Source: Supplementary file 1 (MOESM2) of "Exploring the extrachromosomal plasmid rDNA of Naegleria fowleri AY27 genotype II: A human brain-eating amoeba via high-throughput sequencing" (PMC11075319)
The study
The authors sequence and annotate the circular extrachromosomal ribosomal DNA of a Naegleria fowleri clinical isolate (AY-27) from the cerebrospinal fluid (CSF) of a 28-year-old patient in Karachi with suspected primary amebic meningoencephalitis. They model its predicted proteins and screen drug-like compounds in silico.

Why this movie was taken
It belongs to the identification of the organism by microscopy, before PCR and sequencing. It is most likely a fresh wet preparation of the patient's CSF; the file's own caption does not say, and cultured material was also examined in wet preparation. One panel, transmitted light, with no fluorescent marker or stain mentioned. The view differs between the first and last frames. No labels, clock or scale bar are seen in those frames; magnification, frame interval and duration are not stated.

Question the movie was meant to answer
What do the cells in the fresh preparation look like, and do any change shape or position over time?

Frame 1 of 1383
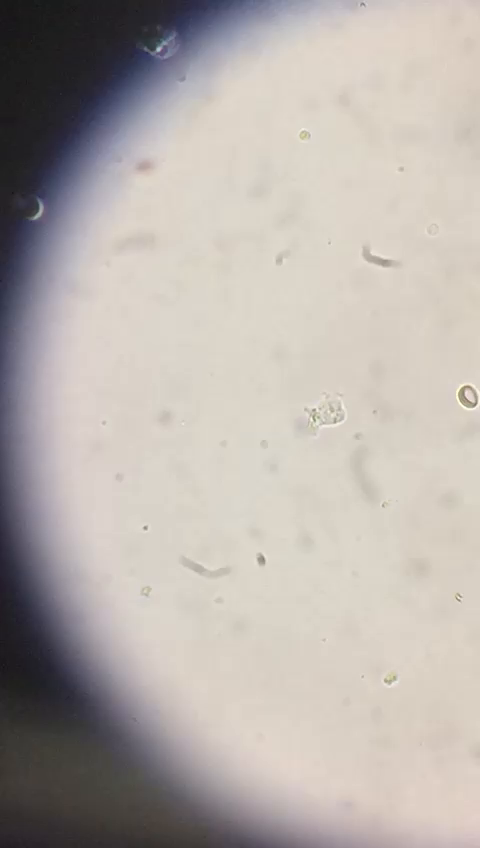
The system is a fresh, unstained preparation, most likely cerebrospinal fluid from a patient with suspected amebic meningoencephalitis, in which living amoebae may lie among host cells. In other work, the feeding stage of Naegleria fowleri, the trophozoite, crawls by polymerising actin and pushing out blunt, cytoplasm-filled lobes while its rear, the uroid, contracts and often trails fine filaments. Its nucleus holds a large nucleolus, where ribosomal RNA is made from many copies of the circular rDNA plasmid this study sequences. The movie asks a simpler question first: does any cell reshape itself or travel, as a live amoeba should and a red cell or debris should not?

The best candidate is the solitary, colourless cell near the middle of the field. Its interior is granular and probably vacuolated, and its outline is irregular, smooth and rounded on one side but ragged with short projections on the other, which could be a uroid or small pseudopods. A host macrophage, a degenerating leukocyte or a clump of debris could look similar, and no nucleus is resolved. The small, round refractile bodies may be red cells or other particles, while the blurred curved rods are probably out-of-focus debris. One frame cannot establish motility, so the cell's identity remains open.

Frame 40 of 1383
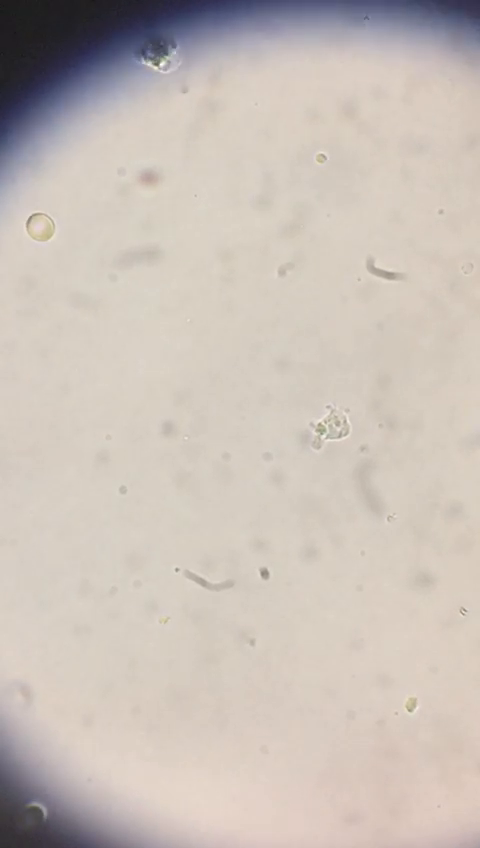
The central candidate cell holds its place while the fluid around it flows, so it is probably stuck to the glass. It keeps its spacing from the curved rods as the whole view shifts. Several small bodies drift past together toward the lower right, including the ring-shaped one that leaves the field. Such shared movement is passive flow. One small refractile body goes from a ring to an irregular fleck as it drifts, which tumbling or a change in focus explains better than crawling.

Attachment fits an amoeba or a macrophage, though sticky debris could hold on too. The cell keeps its granular body and knobbly margin, and a small lobe beside its ragged side is now clearer. That could be a pseudopod or bleb driven by actin and internal pressure, but a slight focus change would look much the same. A second granular, rounded cell near the upper edge, now better lit, also stays put. Neither cell has shown directed crawling.

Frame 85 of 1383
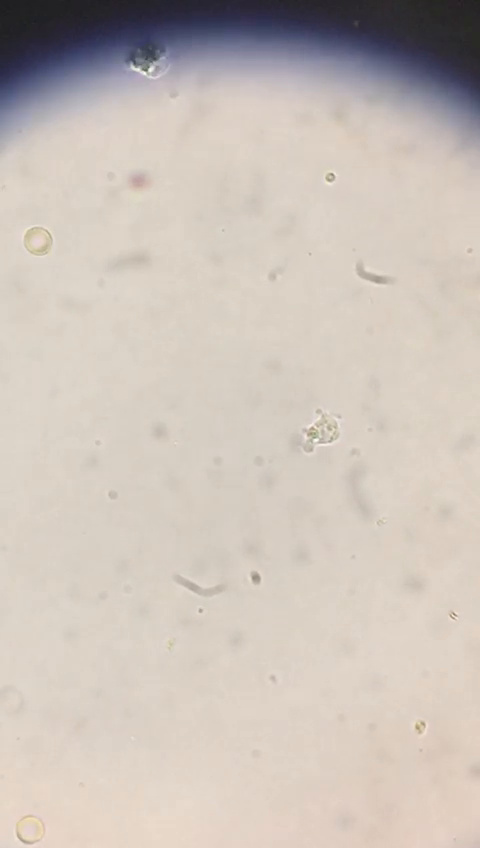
The fluid keeps flowing past two anchored cells, and neither has begun to crawl. The central cell and the granular cell near the upper edge keep their positions relative to the curved rods. Meanwhile small specks drift steadily down and to the right. The two large rings follow the same direction more slowly, probably because they lie in slower fluid near the glass or drag against it. The small refractile round body also changes from unevenly bright to a dark rim around a bright spot as it drifts, as a tumbling or refocusing particle would.

The central cell's side lobe and short projections persist without clear growth or retraction. This weakens the idea that the lobe was a fast pseudopod or bleb; it may be a static protrusion or adherent debris. With the lobe, the cell is about 1.7 ring diameters long and 1.3 wide. If the rings are red cells of about 7.5 µm, that is roughly 13 by 10 µm. Size therefore does not separate a leukocyte from an amoeba: trophozoites in another wet preparation of CSF from Karachi were put at 12–15 µm (PMC11614516).

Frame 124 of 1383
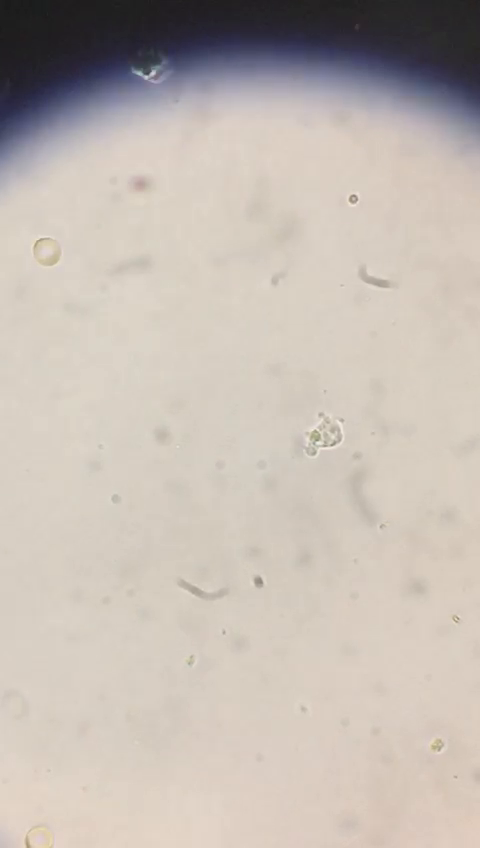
The central cell is still anchored and shows no locomotion: it keeps its spacing from the curved rods while fluid carries loose bodies past. The small refractile body near the upper rod travels several times farther than the two large rings, although all head down and to the right, which again fits passive drift at different depths.

The upper ring briefly becomes shaded on one side, then looks evenly lit again. The illumination edge swept over it and back, so this was not a cell response. The shading reveals a smooth surface without visible granules, consistent with a red cell but not proof of one.

The central cell's rounded inclusions and side knobs now stand out more sharply, probably through focus or lighting. The inclusions could be vacuoles, in an amoeba or a phagocyte. The small, round knobs look more like stable blebs or attached particles than the broad advancing pseudopod of a crawling trophozoite. The cell near the upper edge is too poorly lit to judge its shape.

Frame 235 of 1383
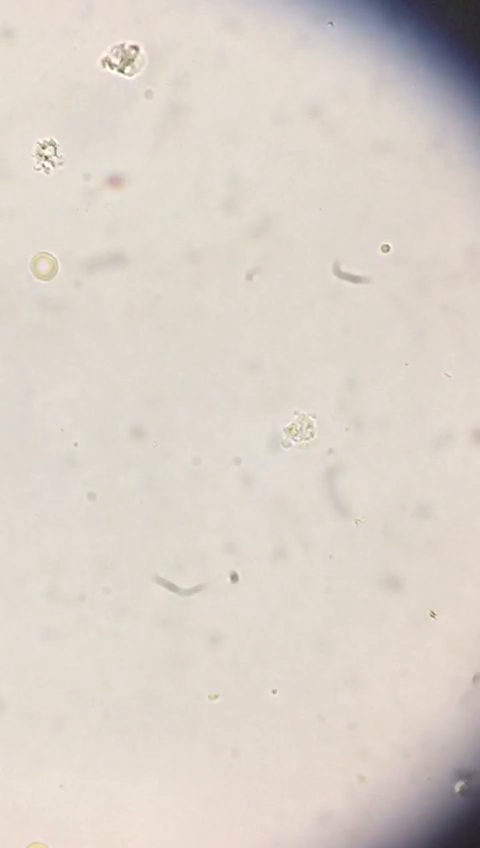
The fluid now carries in a third granular cell, which enters at the left edge and drifts down and to the right with the small refractile body, at similar speed and faster than the large ring. The shared path makes passive flow more likely than crawling. This cell is about as wide as the ring, with knobs all around its margin. It may be a crenated red cell, a degenerating leukocyte or a loose clump; its changing outline could be tumbling. In other work, Naegleria trophozoites crawl with broad, blunt lobes, unlike these knobs.

The ring shows a clear rim and pale centre, strengthening the case for a biconcave red cell.

The two anchored cells still hold position relative to the rods. Better lit, the upper one has coarse dark inclusions and a smooth, clear border on one side, which could be peripheral cytoplasm of a phagocyte or an amoeba. The central cell looks rounder and its side lobe fainter by the end, probably through focus, because the whole cell loses contrast together. From about frame 205 a faint, granule-free rim shows along its lower edge. This could be the start of a clear protrusion, but it is too faint to separate from a focus halo.

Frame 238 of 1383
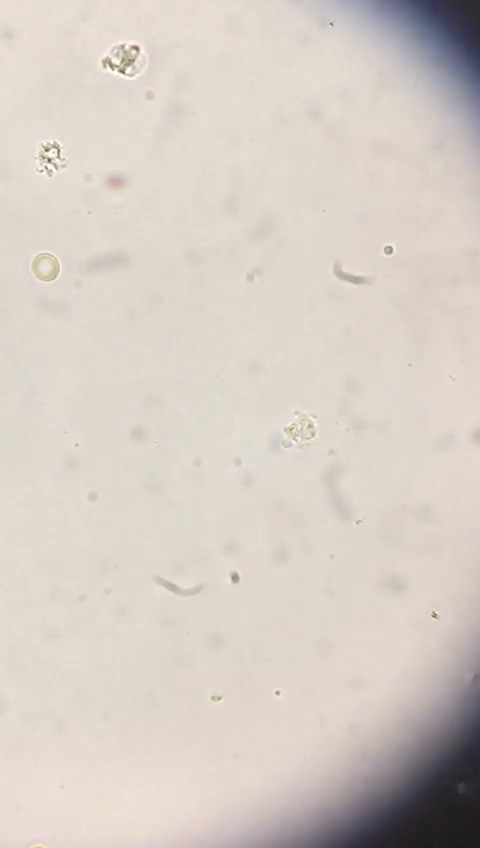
The living or once-living cells show no active response over these three frames; only the fluid is moving. The knobbly third cell, the small refractile body and several specks all shift slightly down and to the right, and the ring moves less, mainly sideways. This again fits flow at different depths. The third cell keeps projections all around its margin as their arrangement changes slightly, which suggests tumbling more than a pseudopod extending in one direction.

The two anchored cells keep their place and inclusions. The central cell's faint side lobe is still present, so the earlier suggestion that it was being withdrawn gains no support here. In other work, Naegleria pseudopods form and move over seconds, so an interval this short may simply be too brief to reveal crawling; it neither identifies these cells as amoebae nor rules them out. The darkening at the lower edge is the illumination boundary moving, not a change in the sample.

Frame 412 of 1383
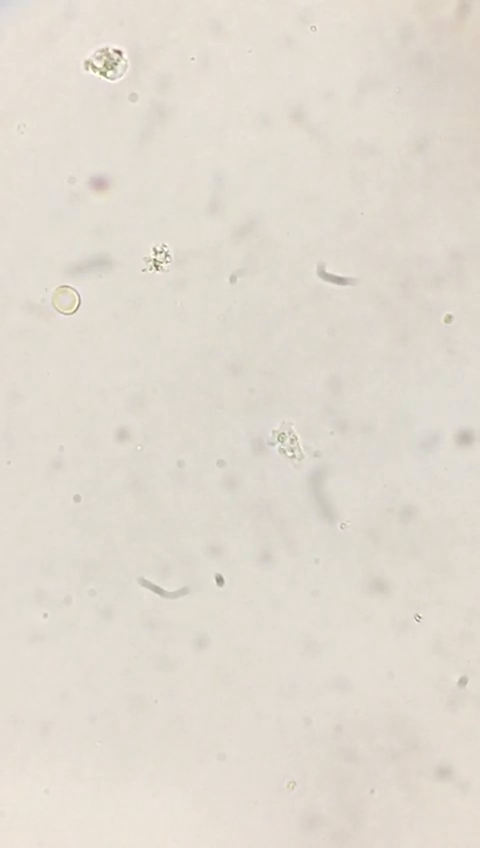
The central cell pushes out a broad, clear, granule-free lobe, the first convincing cell response. By about frame 274 a smooth, transparent lobe, roughly three-quarters of a ring diameter wide, bulges from its lower side while the granules stay behind. Granules then move in, and by the end the lobe has narrowed to a taper and the cell has lengthened. This sequence, clear cytoplasm first and granules after, is what a pseudopod or a bleb does in an amoeba or a leukocyte; in other work, Naegleria gruberi uses both actin-rich protrusions and blebs (PMC13598255). The lobe points partly downstream, so flow may have helped draw it out. The front has moved but the rear has not: the large greenish inclusion shifts only about 0.15 of a ring diameter relative to the rods.

The old side lobe stays attached near that inclusion, smaller and fainter by the end. A stationary blurred spot beside it is a separate, out-of-focus body.

The upper cell keeps its place, coarse inclusions and smooth border. The knobbly third cell travels smoothly down and right past the ring, at about the speed of nearby specks. Its projections rearrange as it goes, which again fits passive carriage and tumbling, although fragile knobs could also be shifting.

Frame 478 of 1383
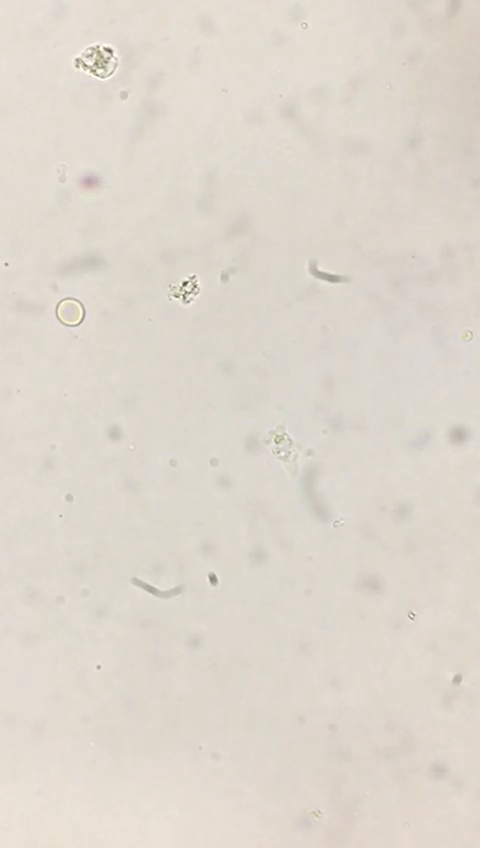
The central cell keeps extending at its front, and its rear now begins to follow. A rounded, pale, granule-poor tip grows beyond the old taper by about frame 424 and lengthens downstream, while the bead-like inclusions that ran along the taper end up clustered upstream. The large greenish inclusion near the rear edges toward the extension by about 0.2 of a ring diameter relative to the fixed rods. Protrusion first and the cell body after it is the order expected of crawling, with actin or internal pressure driving the tip and contraction drawing up the rear. The extension is faint and narrow and still points along the flow, so a membrane being drawn out from a loosely tethered or damaged cell remains possible. The cell fades overall, as a cell flattening on the glass would, although local focus could do the same; the upper cell stays sharp.

The upper cell keeps its shape and place. The knobbly cell drifts steadily down and to the right, outpacing the ring, and looks more compact as its knobs reorient, still consistent with passive tumbling.

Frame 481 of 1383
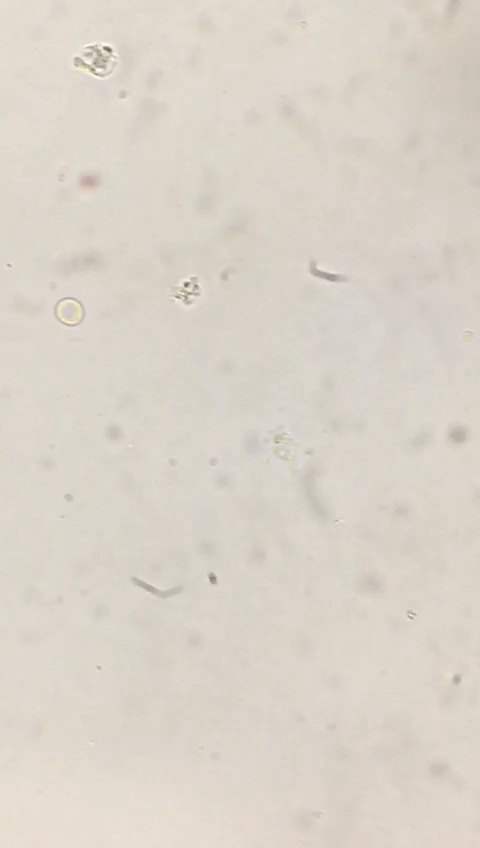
The cells make no convincing active response over these three frames, and the flow moves loose bodies only slightly. The central cell's pale downstream extension almost disappears and its inclusions blur, but its body holds its place beside the out-of-focus rod. Real withdrawal that fast is unlikely. Small specks across the field soften at the same moment, and the inclusions of the anchored upper cell merge into coarser dark patches, so a focus or image-quality change explains this better.

The sudden fading therefore says nothing about whether the extension is a pseudopod; it shows only how little contrast so thin and granule-poor a part of the cell has. The slower growth before this interval does not depend on one sharp frame.

The knobbly cell edges down and to the right while the ring barely moves, which still fits passive drift. This interval is too brief to test for slow amoeboid movement.

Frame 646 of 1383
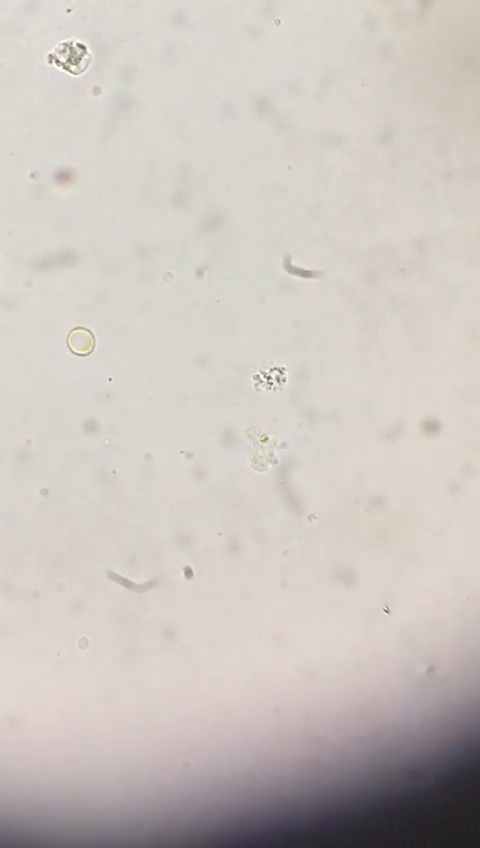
The central cell crawls a short way: its front spreads, then its rear is pulled up behind. After the blur passes, the granule-poor front widens into a thin sheet between two tips, one downstream and one toward the side. The front reaches about as far as it will by roughly frame 520. The large refractile inclusion near the rear then moves toward it by nearly half a ring diameter relative to the rods, and the trailing edge comes forward too. Late on, the sheet rounds into a blunt lower end joined by a narrow waist to an upper part, where a small pale lobe now sits behind the inclusion. In an amoeba this rear lobe could be a uroid, in a leukocyte a uropod. Actin-driven spreading followed by contraction would produce this order. The travel is still partly downstream, so flow may assist, and focus changes alter how crisp the parts look.

The knobbly cell approaches the central cell without touching it. It moves steadily, in the same direction as the ring but about three times as far, so flow explains the approach better than attraction. Its knobs persist all around, as on a crenated or degenerating cell.

The upper cell stays put, with minor outline and inclusion differences that focus could explain.

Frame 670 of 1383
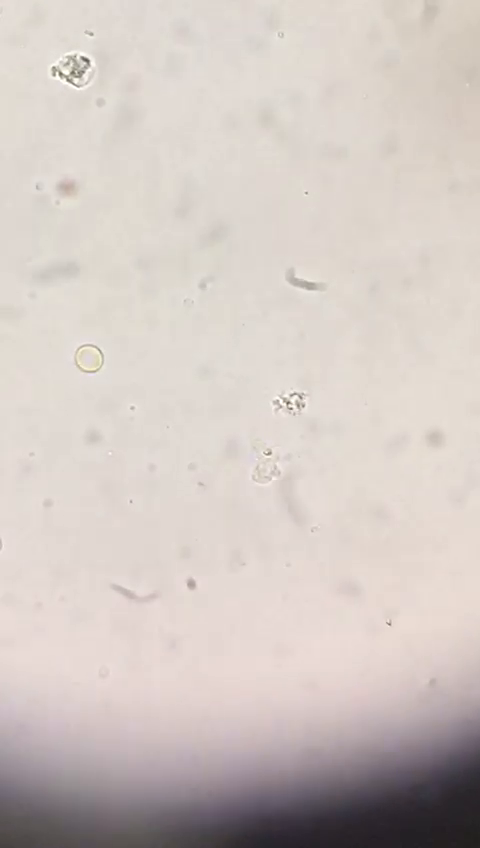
The central cell keeps its two-part form, so the rounded lower end is a real feature and not a moment of sharp focus. The pale rear lobe, the refractile inclusion, the waist and the lower end all persist while the illumination edge sweeps up and back. The inclusion turns very dark midway and then lightens, and the upper part fades by the end, but both changes follow the light and focus. They do not show cytoplasm draining from one end to the other. The cell holds its position relative to the rods, so after its recent advance it has paused. In amoebae and leukocytes, protrusion and rest commonly alternate, though a short interval like this cannot establish a cycle.

The knobbly cell drifts down and to the right, now passing to one side of the central cell without slowing or turning toward it. The ring moves the same way but less, which again fits flow rather than attraction. The upper cell keeps its shape and place.

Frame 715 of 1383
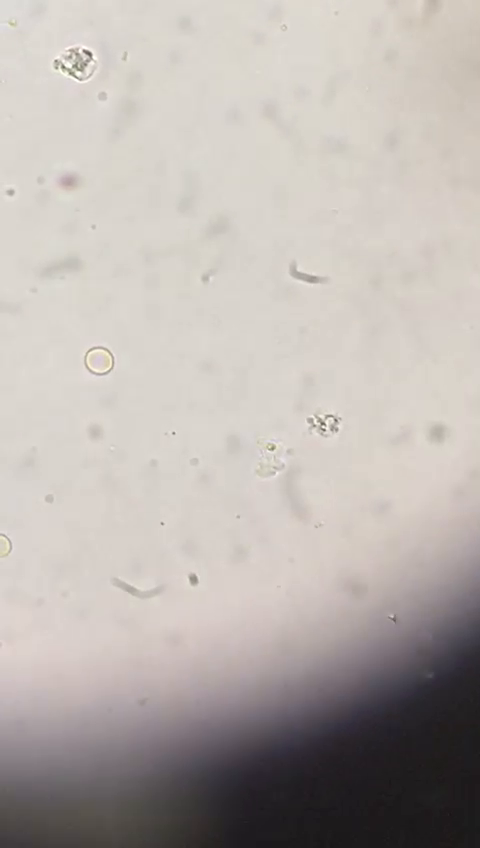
The central cell holds its shape and place, so its pause continues. The pale rear lobe, the refractile inclusion, the waist and the rounded lower end with small beads on one side are all still there at the end. In between, the lower end looks pale and poorly defined and the upper part looks broader, then the earlier appearance returns. A reversible change like that fits shifting focus and light better than cytoplasm moving between lobes or a leaking cell. The inclusion keeps its place within the cell without shrinking, collapsing or refilling, so it does not behave like a contractile vacuole emptying during this interval. It could be a refractile granule, a lipid droplet or an ingested particle; a nucleolus is less likely because nothing resembling a nucleus surrounds it.

The knobbly cell passes beyond it, still down and to the right and several times faster than the ring, so it is probably carried by flow. A second ring enters at the left edge. The upper cell stays attached and granular.

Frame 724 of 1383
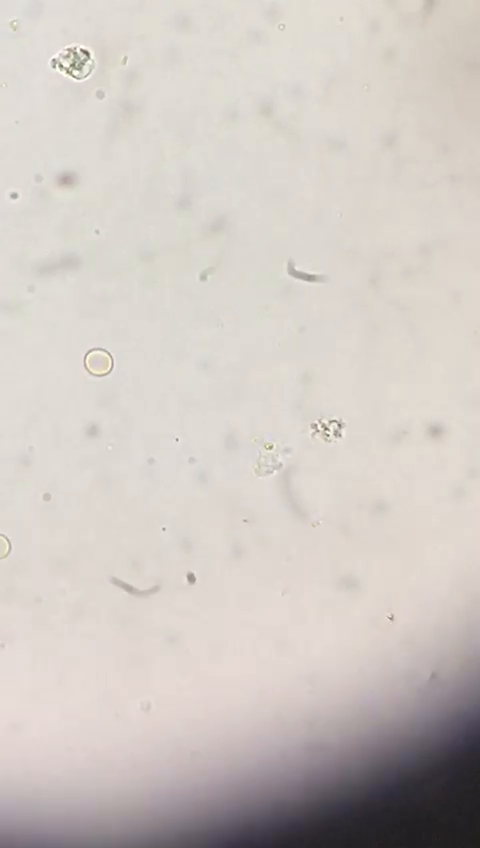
The central cell makes no visible response over these nine frames; it keeps its lobed outline and its place. The rear lobe, inclusion, waist and rounded lower end can all still be traced. The area below the inclusion looks more granular as the light changes and the inclusion turns darker and then paler, but the outline does not follow, so a small focus or lighting change explains this better than cytoplasm flowing between the lobes. The cell remains pale and low in contrast. That fits a cell flattened on the glass, although a degenerating cell could look the same.

The knobbly cell keeps drifting down and to the right, away from the central cell, at about the pace of nearby specks and ahead of the ring, as passive flow predicts. The upper cell stays attached, with only minor differences in its inclusions.

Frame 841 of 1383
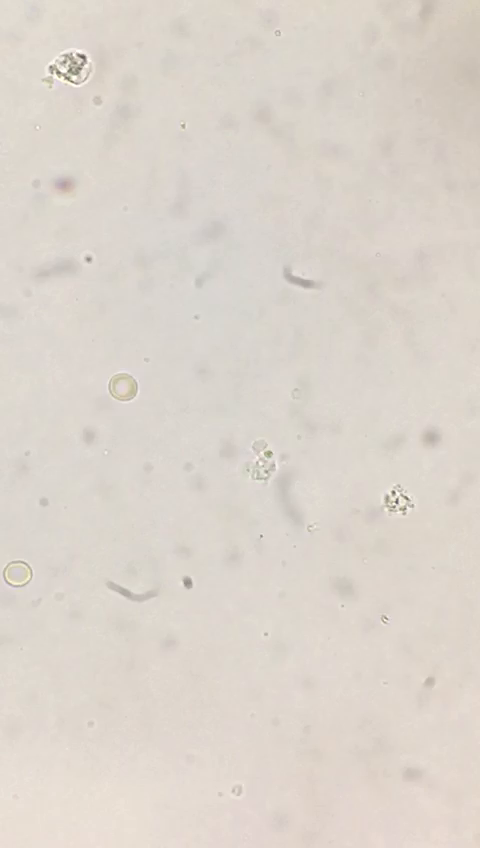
The central cell rearranges its lower body while its rear lobe stays where it was. Through the first half, the lower end grows a small, pale tip and then narrows; late on it becomes a compact, beaded, granular mass. The smooth, round lobe beside the refractile inclusion stands out sharply only from about frame 814, but it is present throughout the interval, so it has come into focus and is not newly blown out of the cell. The ring's centre and rim change at about the same time, which supports a focus change. The lobe's persistence fits a rear swelling, such as a uroid or uropod, better than a brief bleb; adherent debris is also possible. The inclusion creeps about a tenth of a ring diameter toward the lower body, so there is little travel. The beaded, gapped look could mean a stressed cell, or only granules brought into focus.

The knobbly cell keeps drifting away about three times as far as the first ring, still passively. The upper cell stays attached with a clear, smooth border; a small particle reaches its ragged side along the flow, so it was not shed by the cell.

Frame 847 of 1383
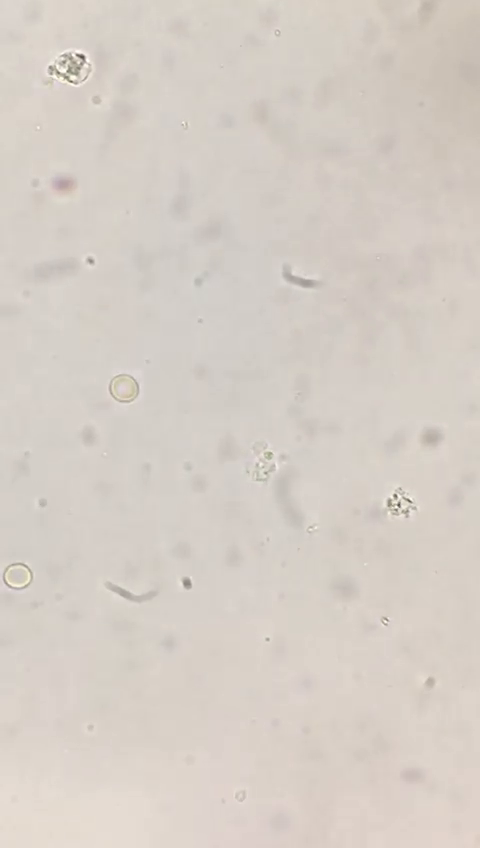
The cells make no convincing active response over these six frames; flow continues and the anchored cells hold their places. The central cell's pale upper lobe loses its crisp border and its dark inclusion fades. A faint small ring-like body just above it almost disappears at the same time, and the upper cell's inclusions also look paler, so a focus or image-quality change explains this better than a bleb retracting or the cell emptying.

The lobe stays beside the inclusion while nearby free specks shift visibly downstream. It is therefore attached to the cell, as a bleb would be, though a body caught against it would behave the same way. The cell keeps its spacing from the rods, with no crawling.

The knobbly cell moves slightly down and to the right, at nearly the pace of the specks, and the rings barely move, as before. The interval is too short to exclude slow amoeboid movement.

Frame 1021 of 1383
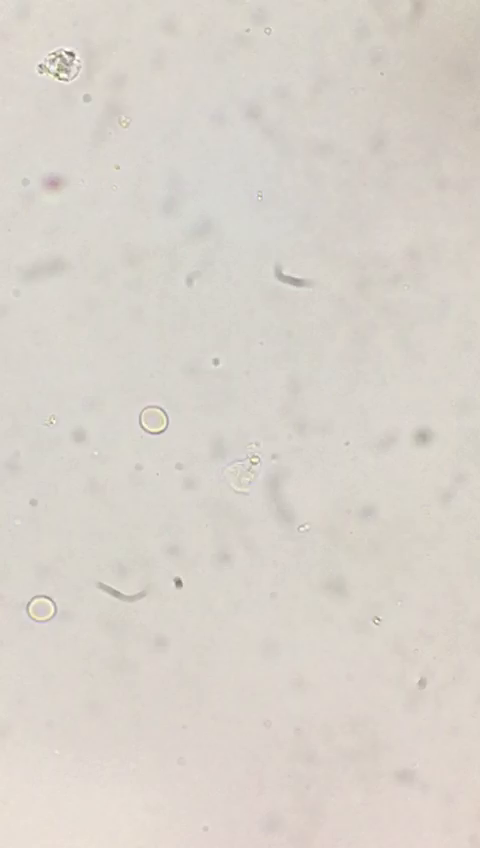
The central cell pushes out a broad, pale, granule-poor lobe, the best evidence so far of a living, motile cell. The lobe starts as a point on the side facing away from the rods, widens quickly into a smooth-edged sheet, then persists and swings downward. It begins by pointing partly upstream, which flow cannot cause by dragging or stretching a soft cell. Actin polymerisation, with cytoplasm pushed in behind it, probably drives the lobe. This weakens the reading of a mainly degenerating cell.

The refractile inclusion stays at the opposite end, beneath the small rear lobe, which thins and becomes beaded. Together they probably mark a trailing rear: in other work, the uroid of N. fowleri is a cluster of rounded bulges (PMC10558758), although leukocytes also trail a uropod. The inclusion follows the lobe by about a quarter of a ring diameter relative to the fixed debris, moving across the flow while the rings go with it, as slow crawling would. A trophozoite fits, but a spreading macrophage or neutrophil could look the same, and no nucleus is resolved.

The knobbly cell drifts out of view and the rings move steadily downstream, all passively. The upper cell stays attached without a comparable lobe.

